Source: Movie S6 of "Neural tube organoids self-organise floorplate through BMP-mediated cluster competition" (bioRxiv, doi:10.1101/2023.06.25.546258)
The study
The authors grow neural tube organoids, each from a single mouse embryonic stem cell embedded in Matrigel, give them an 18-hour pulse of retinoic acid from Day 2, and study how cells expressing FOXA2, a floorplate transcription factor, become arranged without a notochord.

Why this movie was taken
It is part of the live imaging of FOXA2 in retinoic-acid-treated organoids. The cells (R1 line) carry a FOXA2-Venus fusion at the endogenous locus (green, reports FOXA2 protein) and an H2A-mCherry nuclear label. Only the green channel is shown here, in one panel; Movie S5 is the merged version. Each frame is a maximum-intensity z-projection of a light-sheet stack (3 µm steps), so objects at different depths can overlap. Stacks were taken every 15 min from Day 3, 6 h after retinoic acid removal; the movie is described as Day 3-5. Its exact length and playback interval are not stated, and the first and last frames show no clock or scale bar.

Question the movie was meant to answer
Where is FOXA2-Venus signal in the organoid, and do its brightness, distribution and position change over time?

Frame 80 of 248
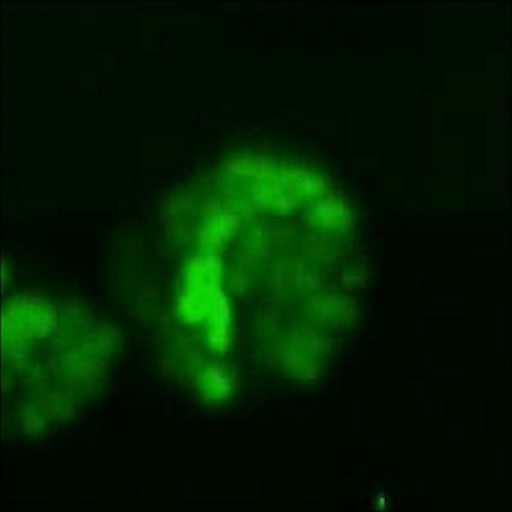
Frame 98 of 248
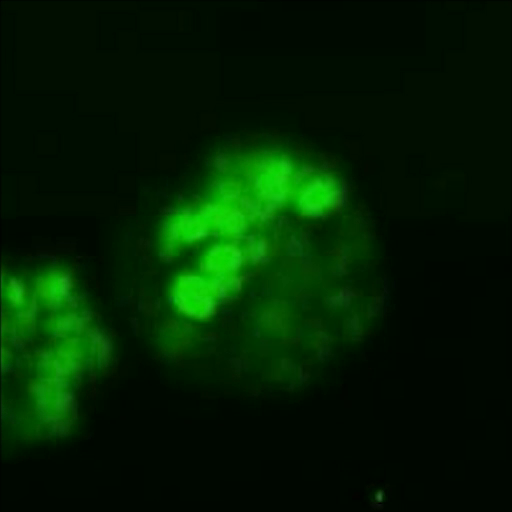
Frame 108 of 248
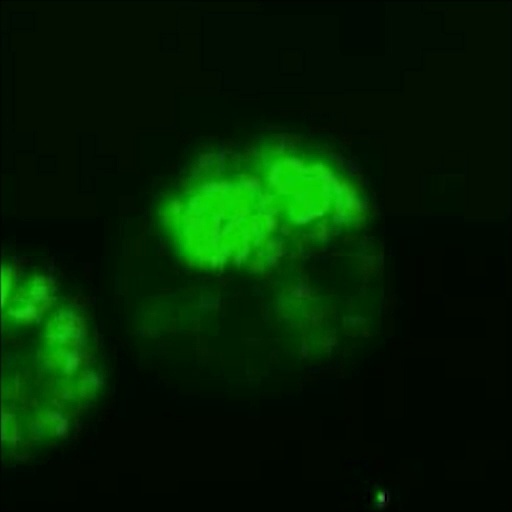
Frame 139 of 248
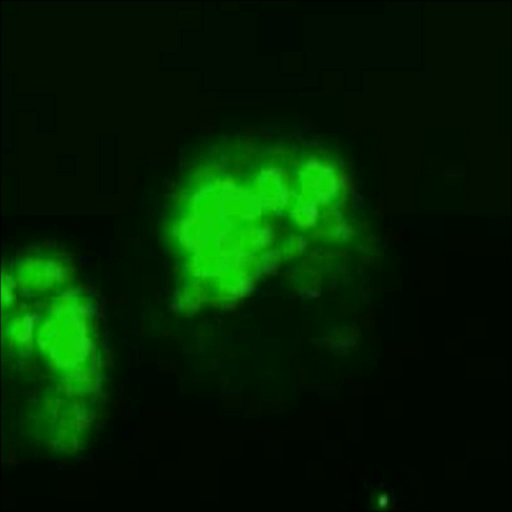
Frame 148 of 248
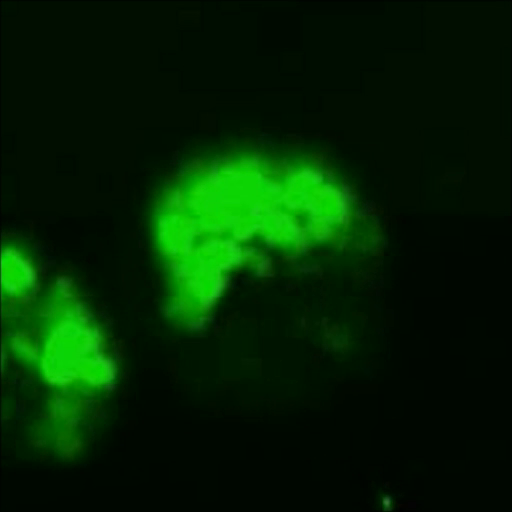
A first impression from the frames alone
A moderate FOXA2 territory is transient and clears while the high territories merge. Seen: the far flank holds broad moderate FOXA2-Venus at frames 71-85, thins to scattered patches at 98-113, and is near background by 139, while the bright groups join and stay bright. The notes say H2A signal persists there in the merged movie. Known: in the embryo FOXA2 is induced locally by notochord Shh. Inference: with no notochord, FOXA2 may first come on broadly, and most cells then lose it, so a pole would form by reversing expression as well as by gathering positive cells. Alternatives are positive cells leaving for the pole, or turning to a deeper, dimmer position.

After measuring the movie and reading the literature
FOXA2 fades from one flank of the organoid
In one neural tube organoid, a flank with moderate FOXA2 signal loses almost all of it over roughly half a day while nuclei remain there and the bright FOXA2 groups join elsewhere; this is probably the FOXA2 loss ("extinction") the authors already describe, seen in the organoid they show as an example of cell sorting, though no single cells could be followed.

What cannot be tested comes first: these are projections, so no nucleus was followed in 3D and Venus per cell was not measured. What follows is about a region of one organoid.

Neural tube organoids make a floor plate without a notochord. Does FOXA2 become confined to one pole because positive cells gather, or because cells elsewhere lose FOXA2? The first reader saw a flank with moderate FOXA2-Venus clear while brighter groups merged.

The clearing is real. Flank Venus falls from 47 grey levels at frame 80 to 25 at 108 and 6 at 139, while H2A-mCherry changes by about 5%. All three flank sectors fall below a third of peak with H2A kept, and 6 of 6 threshold pairs agree. The pole brightens in the same frames, so it is not bleaching. Correcting for repeated frames, it takes about 12 h.

Fading roughly in place is the better explanation (about 70%). The bright lower stripe, known to move into the pole, served as control: flow on the green channel moved it 65 degrees, and 43 of 68 points stayed bright. Flank points moved 5 degrees and 0 of 163 became bright. But this evidence is limited. Only 77 of 163 flank points met a strict loss rule, and 17 of 68 stripe points met it falsely. Two other flow versions and two trackers failed the control. Movement is not excluded: the signal retreats from the far edge towards the pole, and a late patch shifts about 16 degrees as it dims. Some signal returns at the right side at the very end.

The broader reading, that a pole forms by reversing expression as well as by gathering cells, is the paper's own result: extinction only in 45%, sorting only in 35%, both in 20% of 93 organoids. BMP4 suppression with NOGGIN protection is its proposed cause, untested in this movie. "Most cells lose it" is not established, as cells were not counted. Two of two other organoids also lose FOXA2 outside the winning cluster.

What is left is a footnote. Fig. 2D presents this organoid as sorting and outlines two groups; the moderate flank lies outside both at 20 h and is dark at 34 h. It probably shows both behaviours. The authors already warn that sorting may be overestimated in projections. The decisive check is Venus per tracked nucleus in the original stacks, frames 71-139, with the stripe as control.

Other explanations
1. Flank positives move into the pole: about 20% as the main cause, and a likely late contributor. For: retreat from the far edge; a 16-degree shift of residual signal at frames 106-126; the neighbouring sector rising from 75 to 96, then falling to 65; the last patch touching the pole's edge at 109-121; a small -5 degree flow towards the pole. Against: mean flank Venus had already halved (52.8 to 24.8) by frame 108, no flow point from the flank ends bright, and the patch itself dims. Pole gain cannot decide, since new synthesis also raises it.
2. Rotation or depth: about 7%. For: H2A nuclei can replace those rotating away, and some signal reappears at 0-30 degrees very late. Against: maximum projection, flat H2A, lower-right stays dark. Needs the stacks.
3. Death of positive cells: about 3%. Bright H2A clumps at frames 103-126, but 0.6-2.9% of the flank with no clear rise. No death marker.
4. Bleaching, scaling, dilution: under 2%.

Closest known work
Nearest: the source preprint 10.1101/2023.06.25.546258 (opened). Same: live FOXA2 loss outside the winning cluster plus sorting. Left as new: only that this un-outlined moderate flank, in the organoid shown as Sorting, also fades.
PMC8159931, Nat Commun 2021, human neural tube organoids (opened in passages): FOXA2 first scattered, then patterned; no per-region live loss in those passages.
PMC11501038, PLoS Comput Biol 2024 (opened in passages): floor plate modelling and mouse work; cites the source preprint; no organoid FOXA2 loss in those passages.
PMC4264068, Meinhardt 2014 (tried, not in the open collection).
PMC2879390, PLoS Biol 2010 (seen in search only; not opened).

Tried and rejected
First mask merged the neighbour from frame 65, replaced. Frame-statistics script failed on import, rerun. Patch tracking kept 5 flank tracks and lost the stripe. Template tracking failed its control. Flow on log-green and on H2A under-tracked the stripe (27 and 17 degrees); only linear green passed, one of three versions, so it is supporting evidence. The earlier H2A flow had no control and should not be relied on. Fixed-sector mean angle is biased towards no movement. Bead too variable as a standard. S4/S2 masks are coarser. Eight searches did not return the source paper or a published version.

